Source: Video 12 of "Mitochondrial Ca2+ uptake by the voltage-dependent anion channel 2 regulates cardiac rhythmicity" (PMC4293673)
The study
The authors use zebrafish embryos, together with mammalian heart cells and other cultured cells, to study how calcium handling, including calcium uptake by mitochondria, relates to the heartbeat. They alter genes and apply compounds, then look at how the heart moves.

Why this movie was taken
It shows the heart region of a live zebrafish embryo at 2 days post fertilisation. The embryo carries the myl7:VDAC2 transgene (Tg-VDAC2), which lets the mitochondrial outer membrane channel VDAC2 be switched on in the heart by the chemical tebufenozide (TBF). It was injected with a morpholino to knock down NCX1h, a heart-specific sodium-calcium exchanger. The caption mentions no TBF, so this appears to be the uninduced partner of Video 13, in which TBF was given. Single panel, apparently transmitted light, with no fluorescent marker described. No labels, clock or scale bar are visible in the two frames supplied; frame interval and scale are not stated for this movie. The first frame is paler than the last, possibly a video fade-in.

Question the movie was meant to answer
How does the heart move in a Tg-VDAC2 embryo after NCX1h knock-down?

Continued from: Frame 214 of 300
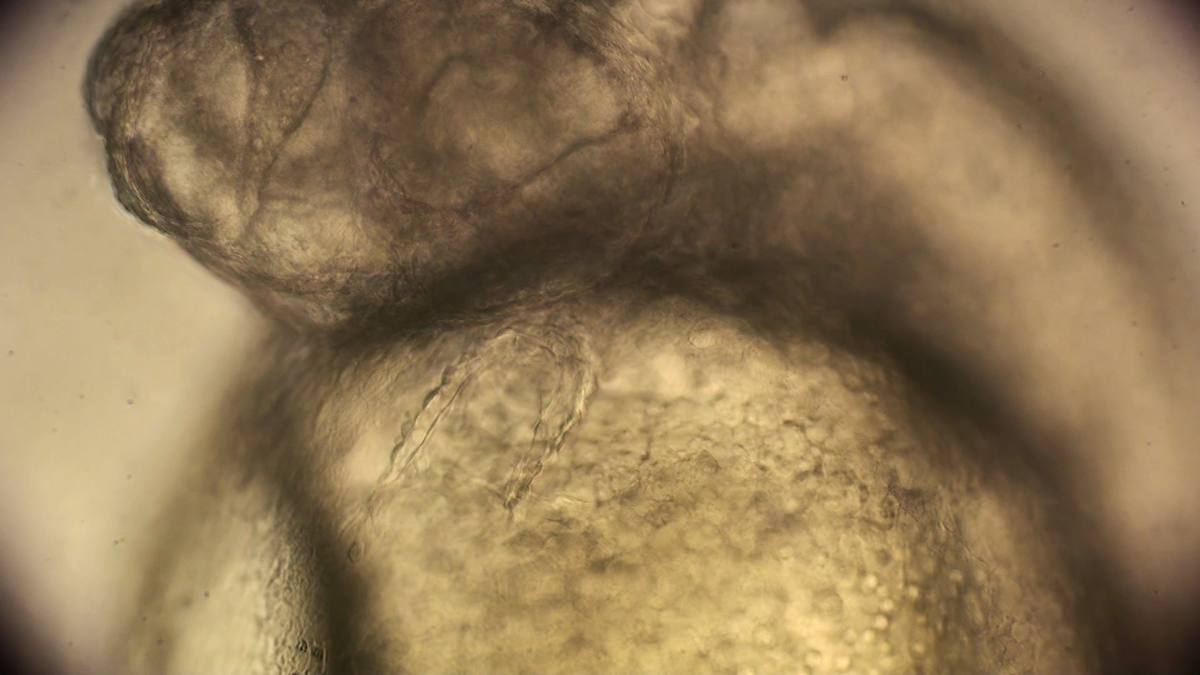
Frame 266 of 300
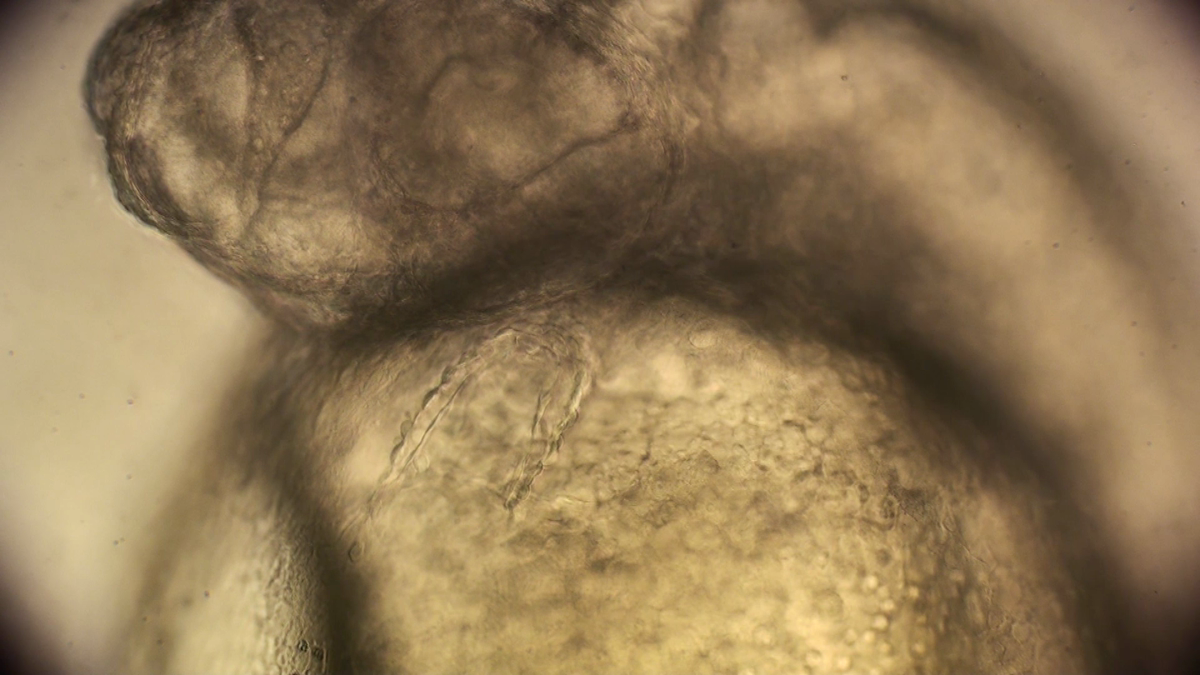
The upper trunk-side wall now makes the largest movements so far. It pulls inward around frames 218 to 233, returns, then pulls in again from about frame 248 and is still held in at 266, displaced by about 2% of the chamber's width. The inner, endocardial line is carried with the outer wall, so this is movement of the whole wall. Near frame 258 the neighbouring stretch toward the yolk has moved back out while the upper stretch remains in, and the lower end scarcely moves.

The hold lasts more than half a second at the assumed video speed, far longer than the earlier twitches. Probably, these cardiomyocytes relax slowly because calcium they cannot export keeps their myofibrils active. The snout-side wall twitches briefly at about 226 to 229 and 253 to 263, on its own schedule, so the chamber is active in patches but not squeezed as a whole.

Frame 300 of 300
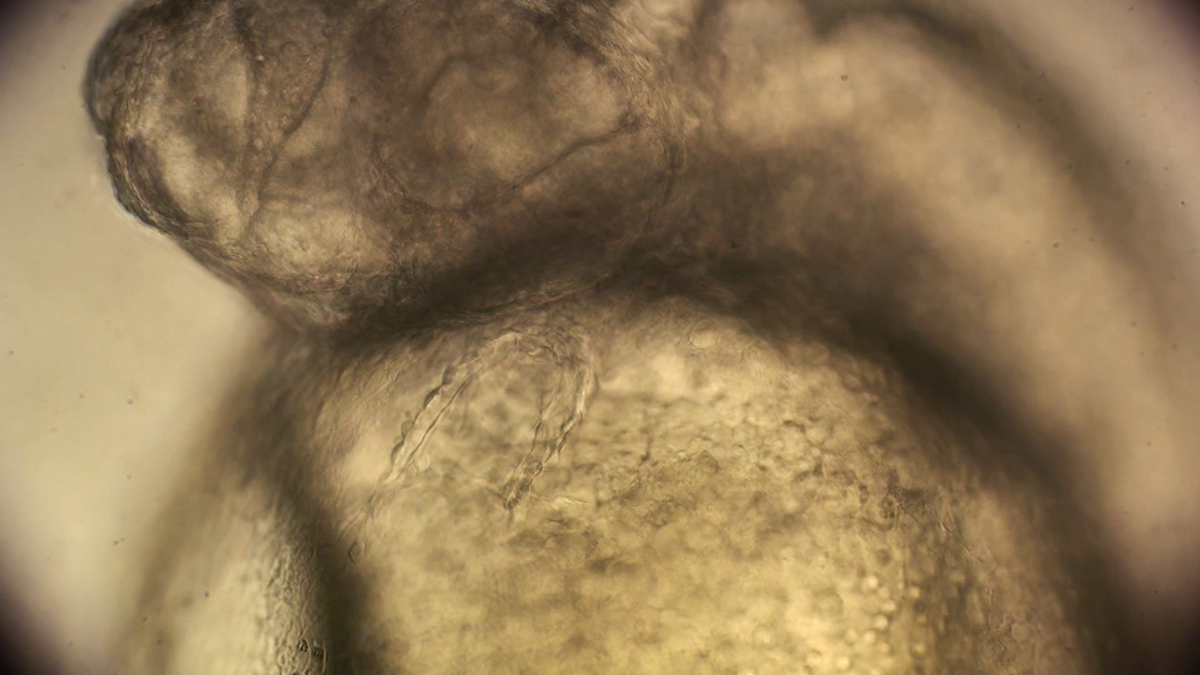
The upper trunk-side wall stays pulled in until about frame 283, then swings outward between 284 and 292 and ends relaxed, carrying its inner line with it. This release is the largest single movement in the recording, yet it spans only about 3% of the chamber's width. The snout-side wall makes only small shifts, the dome changes slightly, and no contraction wave follows.

The cardiomyocytes can therefore still contract and let go; what they lack is a shared time to do so. In this NCX1h-knock-down heart, the result is local, unsynchronised movement comparable to the fibrillation of *tremblor* hearts, without effective pumping. Probably, slow calcium removal holds some patches while others recover. Calcium imaging would test that, and the TBF-treated embryo tests whether more VDAC2 lets mitochondria absorb enough calcium to restore one rhythm.

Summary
A zebrafish heart pumps when coupled cardiomyocytes raise and clear calcium in sequence, so that contraction sweeps from atrium to ventricle. NCX1h normally exports much of that calcium. In this embryo, injected to knock down NCX1h, the visible chamber, probably the atrium, does not beat as a unit but is not still: patches of its two walls twitch inward at different times. Frames 1–17 repeat one still picture and carry no information on rhythm. In the live frames, 18–300 (about 9 seconds at 30 frames per second, which is assumed), brief twitches recur irregularly in the snout-side wall and the middle and lower trunk-side wall. From about frame 218 the upper trunk-side wall makes slower, larger movements, including an inward hold from about 250 to 283 before it releases. Head and nearby yolk only drift slightly and show no such twitches.

Probably, calcium that is not exported deprives cardiomyocytes of a shared contraction–relaxation cycle. In *tremblor* hearts, cytosolic calcium is raised, cyclic transients are lost and sarcomeres are disassembled by 48 hours (PMC5576919), which would also weaken each twitch. Calcium and voltage are not visible here.

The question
The movie answers it: in this NCX1h morphant carrying Tg-VDAC2, apparently without TBF, the heart moves by local, unsynchronised contractions comparable to fibrillation. The movements of the two opposite walls are essentially uncorrelated, no regular beat or wave along the wall is found, and the chamber's width changes by only about 3–4%. This excludes complete arrest and a coordinated beat in the chamber in focus.

In the TBF-treated partner, Video 13, both walls close in turn about every 20 frames throughout, so the absence of a beat here is not a limit of the view. The pair is consistent with rescue by VDAC2. Single embryos cannot show how often rescue happens, and this movie alone cannot show that the knock-down caused the failure. The ventricle is not clearly resolved.

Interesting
1. Twitches last a few frames in some patches, but the upper trunk-side wall stays pulled in for about a second at the assumed speed. Slow calcium removal may prolong contraction there, or that wall may be pulled by tissue out of focus. The movement is clear; its cause is uncertain. Imaging calcium and wall position together, at a known frame rate, would separate these.

2. The outer wall carries rounded, cell-sized bumps that keep their form. They may be cardiomyocytes that failed to flatten, as described in *tremblor* mutants (PMC5576919), or folds in a slack, underfilled wall. Confidence is moderate. Membrane labelling, and blocking contraction with blebbistatin, would show which.

3. No stream of blood cells is visible in the lumen or across the yolk, and the pericardial space may be enlarged. Both fit failed pumping, but morpholino toxicity can also cause oedema, and blood outside the focal plane would be missed. Confidence is moderate for absent flow and low for the cause of oedema. Control morpholinos, labelled red cells and NCX1h mutants would help.

